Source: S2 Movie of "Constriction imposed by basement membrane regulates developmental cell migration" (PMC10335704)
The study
Border cells are a group of 6 to 10 anterior follicle cells that leave the epithelium around stage 9 and move between the nurse cells to the oocyte. The authors change the levels of basement membrane components, such as laminins, in the follicle cells that enclose the egg chamber, and film border cell migration in dissected, cultured egg chambers.

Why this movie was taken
The driver used to deplete laminin in all follicle cells is also active in border cells. Here LanB1 (laminin β chain) RNAi is instead driven by three combined Gal4 lines (C306, slbo, tsl) chosen to target border cells. Top: control, TripleGal4>GFP. Bottom: TripleGal4>GFP;LanB1RNAi. Green is GFP, used to see the border cells; the paper says the tsl enhancer is also active in some posterior follicle cells. Anterior is probably left. Confocal; printed clock 00:00 to 03:08 h, about 4 min per frame. The top panel is black in the last frame, perhaps because that recording is shorter. Scale bar 20 µm.

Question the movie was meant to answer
How do border cells expressing LanB1 RNAi migrate compared with control border cells?

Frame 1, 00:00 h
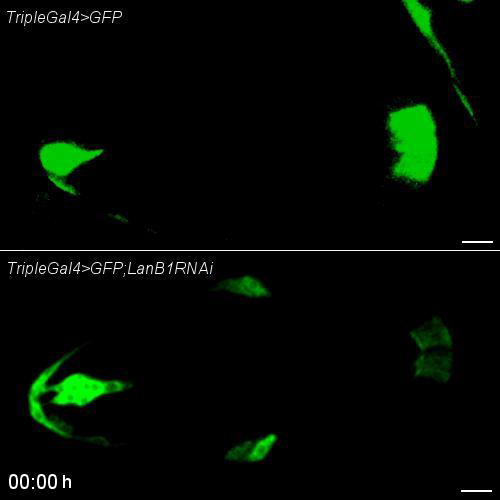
Border cells are follicle cells that round up into a cluster at the anterior pole, leave the epithelium, and squeeze between the nurse cells to the oocyte. From other work, oocyte-derived ligands activate receptor tyrosine kinases on the cluster, Rac-driven protrusions at the front pull on nurse cells through E-cadherin, and the rear must release its neighbours. Laminin lies outside this path, in the basement membrane that follicle cells secrete around the egg chamber. This experiment asks whether border cells need their own LanB1, or whether laminin loss matters mainly through the enclosing epithelium. GFP reports where the drivers are active, not how much laminin remains.

Both clusters are at the start of migration and already polarized. The control cluster sits at the anterior end with one tapered protrusion aimed posteriorly. The LanB1 RNAi cluster also extends a leading process, and its rear is still joined by thin strands to the GFP-positive anterior follicle cells, so it appears to be detaching. It starts slightly further along, so net displacement and speed will be the fair comparison. Posterior-pole follicle cells express GFP in both, as expected from tsl; the labelled cells flanking the RNAi chamber are probably slbo-expressing follicle cells near the nurse cell–oocyte boundary.

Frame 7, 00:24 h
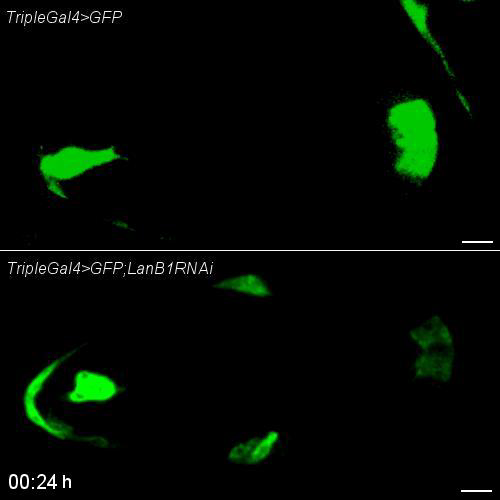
The LanB1 RNAi cluster lets go of the epithelium in this interval, while the control cluster is still pulling from its starting place. In the RNAi chamber, the rear strands to the anterior follicle cells are present at 00:04 and give way one after the other, leaving a clear gap by about 00:12. The long leading process shortens as the cell bodies move up behind it, so the cluster becomes compact and its body advances roughly 8 µm. Probably actomyosin contraction retracts the rear while adhesion to nurse cells holds the front. By 00:24 a small new process points posteriorly, so the cluster has kept its direction.

The control cluster's rear stays at the anterior end, but its leading process lengthens and thickens, probably as cytoplasm or a lead cell moves into it. Detachment, then, does not visibly suffer from LanB1 RNAi here. The RNAi cluster's lead may only reflect its later starting stage.

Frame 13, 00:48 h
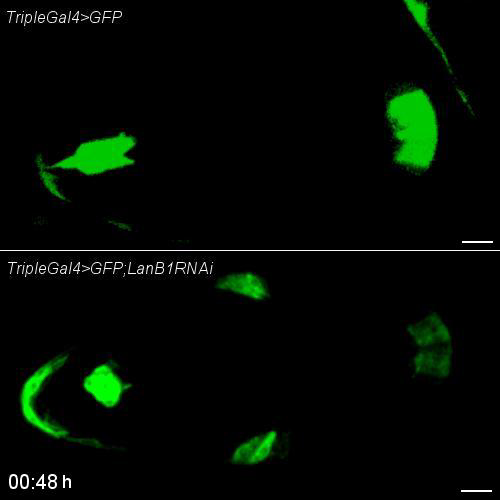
The control cluster now pulls out of the epithelium, reaching the step the LanB1 RNAi cluster took earlier. Its front splits into two processes at about 00:28, one broad and one thin, which probably probe different gaps or grips among the nurse cells. From 00:32 the rear narrows, and the cell bodies flow forward until a fine tail is the only link, or near-link, to the anterior follicle cells. The body advances roughly 18 µm while the leading tips gain only about 5 µm, so this is mostly rear release and the body filling its own protrusions.

The RNAi cluster, already free, keeps moving posteriorly, its body gaining about 7–9 µm. It rounds up, nearly loses its front process around 00:40–00:44, then extends a short one posteriorly by 00:48; its cells may be changing places. It moved less this interval, but the clusters are at different steps, so this is not yet evidence of a LanB1 RNAi defect.

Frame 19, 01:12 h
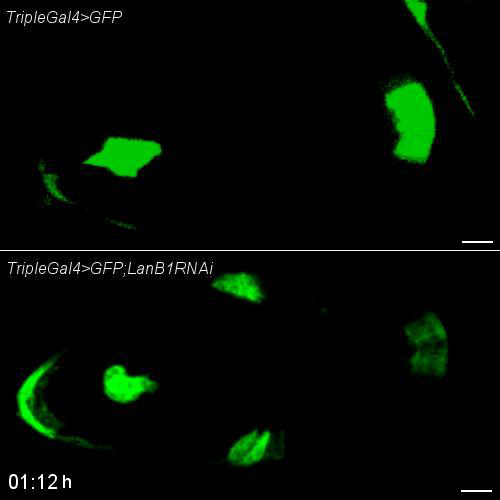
Both clusters are now free and migrating between the nurse cells at similar pace. The control's tail still reaches the anterior follicle cells at 01:00, but by 01:04 it has let go and recoils into the body. The thinner of its two front processes extends until about 01:00. The front then nearly holds its place while the body fills it, and the fork merges into one blunt front. This fits a front anchored on nurse cells, with actomyosin probably pulling in the released rear.

The LanB1 RNAi cluster extends two processes, one posterior and one sideways. A rounded, dark-centred structure, probably a lead cell with its nucleus or a vacuole, enters the posterior process by 01:08. By 01:12 the sideways one has rounded up and the posterior one has thickened, so the cluster still selects a direction.

Each cluster advances roughly 12–16 µm, with the RNAi chamber drifting slightly the other way. So far, LanB1 RNAi causes no evident slowing; this is one cluster each.

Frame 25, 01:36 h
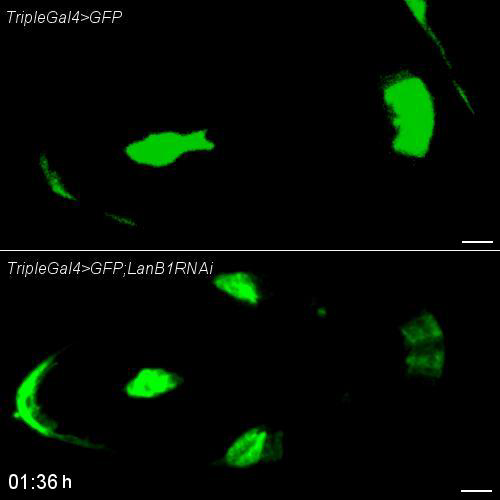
Both clusters are migrating efficiently between the nurse cells, each having settled on one front. The control keeps its pointed rear until about 01:20, then draws it in by 01:24 as its side bulge rounds off. From 01:28 a single lead process lengthens posteriorly, and by 01:36 its tip forks, probably gripping or probing around a nurse cell junction. Its front gains about 34 µm and its body about 24–27 µm.

The LanB1 RNAi cluster reabsorbs its side lobe by about 01:20, becoming a compact oval. This fits front signalling suppressing protrusion elsewhere, known from other work to involve communication between border cells (PMC6718686). Its tapered front reaches forward by 01:28, then creeps only about 5 µm while the body behind it gains about 9 µm.

Allowing for slight chamber drift, the RNAi body advances about 18–20 µm, roughly a quarter less than the control. The control has lost its initial lag and its tip is now further along. Its rear is still about level with the RNAi rear, so much of that lead is one long protrusion, and a modest difference in one pair of clusters cannot yet be called a defect.

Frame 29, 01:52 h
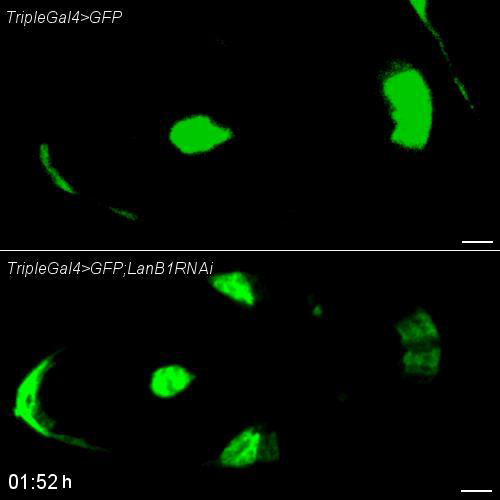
Both clusters are now pulling their bodies up behind fronts that already have a grip on the nurse cells. In the control, the forked lead process resolves into one point by 01:40. Its tip then creeps posteriorly, about 12 µm in all, while the rear advances about 28 µm and the cluster shortens from roughly 57 to 41 µm. As in earlier cycles, this probably reflects actomyosin contraction drawing the rear in while E-cadherin holds the front. The long protrusion was thus productive: its reach became body movement.

The LanB1 RNAi cluster also shortens, its rear gaining about twice as much as its front. It rounds up by 01:44, showing dark spots that are probably nuclei or vacuoles, then points a small process posteriorly at 01:52. The cells may be rearranging, but single cells cannot be followed.

Body advance is about 20 µm in the control and, allowing for chamber drift, 14–16 µm in the RNAi cluster. The RNAi cluster is somewhat slower here, but still moving steadily and in the right direction, so a strong requirement for border cell LanB1 looks unlikely.

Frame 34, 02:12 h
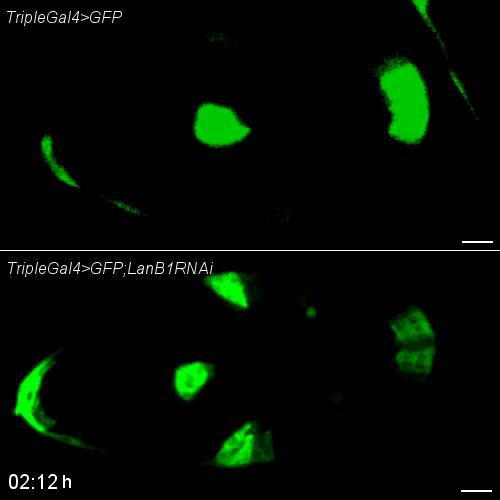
Both clusters keep migrating at nearly the same pace, and the slight RNAi slowdown of the last interval does not persist. The control keeps one pointed leading process, which creeps posteriorly until about 02:04 and then nearly holds. Its rear keeps coming forward, so the cluster shortens from about 41 to 36 µm and broadens. This is the same reach-and-fill cycle as before; the broad, flat-backed body may be filling a wider space where several nurse cells meet, although the nurse cells are unlabelled.

The LanB1 RNAi cluster moves with a shorter, blunter front. Its rear advances steadily while a dark-centred lobe, probably one border cell, stands out at one rear corner from 01:56. The lobe is most prominent at 02:04–02:08, briefly with small side processes, and is smaller but still present at 02:12. A dim posterior process persists and is broader at 02:12. Border cells may be exchanging positions without losing direction, but no single cell can be followed around the cluster.

Allowing for drift, body advance is about 14–16 µm in the control and 14–17 µm in the RNAi cluster. The control remains ahead, but equal speeds here again argue against a strong need for border cell LanB1, provided the knockdown is effective.

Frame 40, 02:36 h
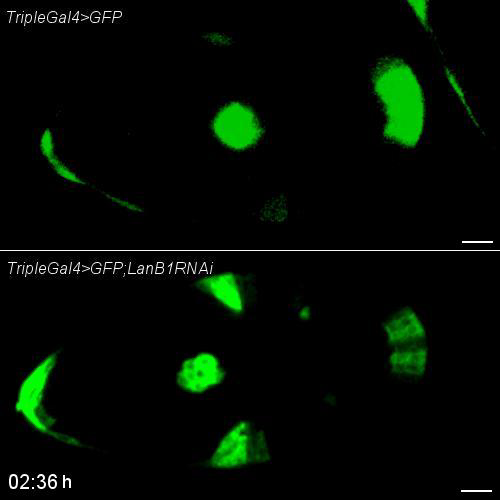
Both clusters slow and round up, which probably means they are nearing the nurse cell–oocyte border. That border is unlabelled, but the control cluster has come level with the flanking follicle cells thought to mark it, and the RNAi cluster lies just anterior to its own. The control loses its pointed front by 02:20, makes a blunt front at 02:28 and a short tip at 02:32, then is nearly round at 02:36. Its body creeps only about 6 µm in 20 min and then hops almost another 6 µm between 02:32 and 02:36, while the flanking cells stay put. The front may have been held up and then slipped through a gap. In all it advances about 12–15 µm. The LanB1 RNAi cluster sends out a small posterior process around 02:24–02:28, then becomes a lobed rosette with several dark centres, probably nuclei. It advances about 10 µm relative to its flanking cells, with some sideways movement. From other work, clusters can switch to a rotating mode that gives little forward speed (PMC5382290); rotation cannot be resolved here.

In the control, GFP rises faintly in flanking follicle cells, probably as slbo-Gal4 switches on, since it is known to be active in centripetal follicle cells (PMC7589894). Tissue moving into focus could contribute. The RNAi chamber already had this signal, so the two may differ in stage. The RNAi cluster is modestly slower here, but still close to the goal.

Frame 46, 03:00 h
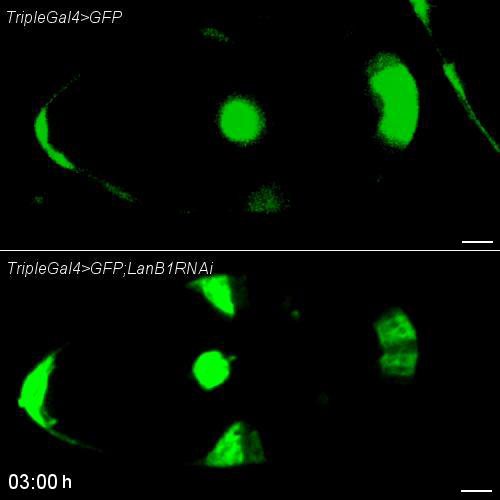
Both clusters are now round and advancing slowly, as expected if they have reached or nearly reached the oocyte border, which is unlabelled. Allowing for the chamber's anterior drift, the control moves only about 6–7 µm. It briefly turns angular around 02:40–02:44, then rounds up without a lasting protrusion. GFP keeps rising in one flanking follicle cell patch, consistent with slbo-Gal4 activity, although focus could contribute.

The LanB1 RNAi cluster loses its lobes and packs from a rosette about 28 µm long into a rounder body of about 26 µm by 02:40–02:44. It loosens slightly at the rear at 02:48 and settles at about 25 µm by 02:52. The change is small, roughly 10% in area, and could reflect cells tightening against each other, rotating, or shifting out of the optical plane. Its dark centres fade, partly because more of the cluster's GFP signal saturates. By 02:52 it holds a thin, short posterior process, so guidance still works. It advances about 5–12 µm, depending on the tissue used as reference, and its front is now almost level with the flanking cells.

The RNAi cluster has thus closed the last gap without stalling, which argues against a severe need for border cell LanB1, if knockdown is effective.

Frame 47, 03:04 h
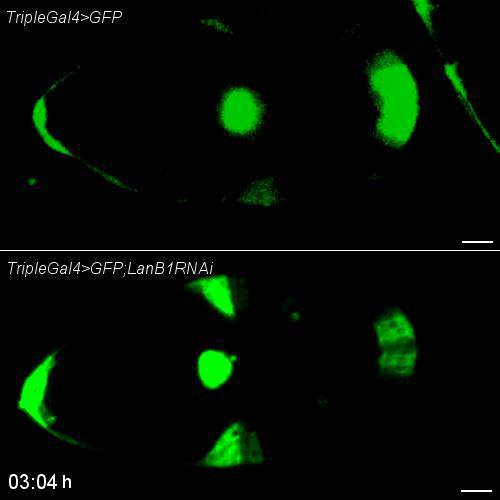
The control border cells have stopped making visible headway, while the LanB1 RNAi cluster takes one more small step. The control cluster shifts sideways by about 6 µm, but its anterior and flanking follicle cells shift with it while the posterior pole barely moves. This is the egg chamber swinging in culture, not migration. The cluster stays round without a protrusion, as expected if it has reached the oocyte, which is unlabelled.

The RNAi cluster's rear advances about 3–4 µm and its front about 2 µm, while the tip of its short posterior process holds still. The body is again closing up behind a held front, probably by rear contraction. Its front is now level with the flanking follicle cells.

These border cells thus detached, kept direction and crossed the nurse cells as the control did, though with somewhat less net displacement. A severe need for border cell LanB1 is therefore unlikely. The enclosing epithelium may be the more important laminin source, but this movie does not test that. Caveats are one cluster each, unmeasured knockdown and possible persistence of earlier LanB1 protein.

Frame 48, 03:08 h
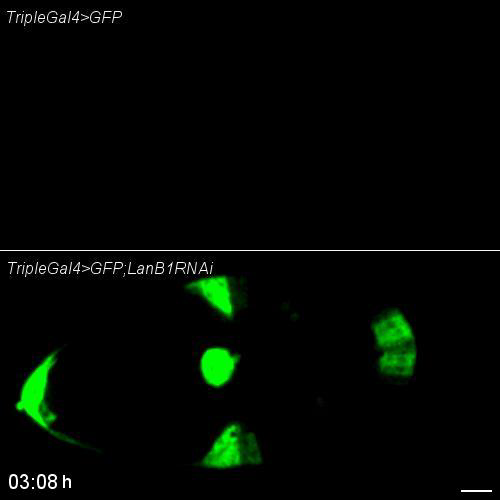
The LanB1 RNAi border cells are still edging toward the oocyte in the last frame. The body advances about 2 µm while the flanking follicle cells shift about 1 µm the other way, so the cluster gains roughly 3 µm on its surroundings. The short posterior process, whose tip held still in the last step, now moves forward with the body and has a broader base. The cluster is probably still pulling on nurse cells in the right direction, although one 4-min step this small is near the limit of what can be measured.

The control gives no data here because its panel is blank, which probably means its recording ended; it cannot be read as cell death or loss of GFP.

The comparison therefore rests on the frames up to 03:04. Through that time the RNAi cluster detached, stayed together and crossed the nurse cells, with about a fifth less net displacement than the control once drift is allowed for in both. This supports border cells needing little LanB1 of their own to migrate, with the earlier caveats: single clusters, unmeasured knockdown and possible persistence of earlier protein.

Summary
Border cells leave the anterior epithelium and crawl between nurse cells to the oocyte. From other work, oocyte ligands guide them through receptor tyrosine kinases and Rac-driven protrusions, and actomyosin contracts the rear (PMC6718686); E-cadherin gives the grip on nurse cells. Both clusters began with a posterior protrusion (00:00). The LanB1 RNAi cluster broke its strands to the anterior follicle cells by about 00:12. The control began less advanced and kept a tail until about 01:00–01:04. Each cluster then repeatedly extended a front, held it and drew its body up behind, clearest in the control's long forked process at 01:36 and its shortening by 01:52. Sideways lobes were reabsorbed. From about 02:15 both clusters slowed and rounded; the control nearly stalled, then hopped about 6 µm between 02:32 and 02:36. The control was level with the flanking follicle cells by 02:36, and the RNAi cluster reached that level by about 03:04. They were probably at or near the oocyte border, which is unlabelled. The RNAi cluster still edged posteriorly at 03:08; the control panel was blank by then.

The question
Partly answered. LanB1 RNAi border cells detach, stay together, keep direction and cross most of the nurse cell region (00:00–00:12, 01:12, 01:52, 03:00). From 00:00 to 03:00, with chamber drift corrected in both panels, the control body moved about 118–127 µm (0.65–0.7 µm/min) and the RNAi body about 91–106 µm (0.5–0.6 µm/min), roughly a fifth less. Much of the gap opened between 01:12 and 01:52, when the control filled its long process (about 47 against 33–35 µm). The RNAi speed still lies within the range of control chambers in the study's S1 and S3 movies (about 0.5–0.75 µm/min), so one slower cluster does not establish a defect. In S1, depleting LanB1 in all follicle cells gave the opposite impression: that cluster was pressed against the oocyte by about 02:00, while its control was still just short at 03:40. No such speeding up appears here. This favours laminin made by the enclosing epithelium, rather than by border cells, as the source that sets migration speed. Limits are one cluster each, different starting stages, unmeasured knockdown and possibly persisting protein. GFP in anterior, flanking and posterior follicle cells also means RNAi is not confined to border cells.

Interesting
1. Flanking follicle cells in the RNAi chamber become inward-pointing wedges and brighten from about 00:48; on one side the inner tip extends about 14 µm and GFP roughly doubles over the movie, on the other the change is smaller. They may be centripetal cells starting to move between nurse cells and oocyte. Leading centripetal cells are known to lengthen apically by about 10 µm at onset, and to do so without needing border cells at the border (PMC10112906). Moderately sure; tilt or focus could contribute. Test with a membrane marker, z-stacks and slbo reporters.

2. The RNAi chamber's labelled anterior and posterior poles draw together by about 15 µm, against about 9 µm in the control. Laminin loss in labelled follicle cells might soften the wall, but stage, tilt or culture could explain it. Low confidence. Test with 3D imaging of many chambers, laminin staining and stiffness measurements.

3. Both clusters round up late, and the RNAi rosette smooths and compacts slightly, from about 28 to 25 µm long between 02:36 and 02:52. The S1 control cluster also ends as a compact ball near the oocyte, so late rounding is probably normal rather than caused by LanB1 RNAi. It could reflect a switch from running to rotating, or tighter border cell adhesion. Fairly sure of the rounding, unsure of the cause. Test by tracking nuclei with myosin and E-cadherin reporters, or by local Rac photoactivation.

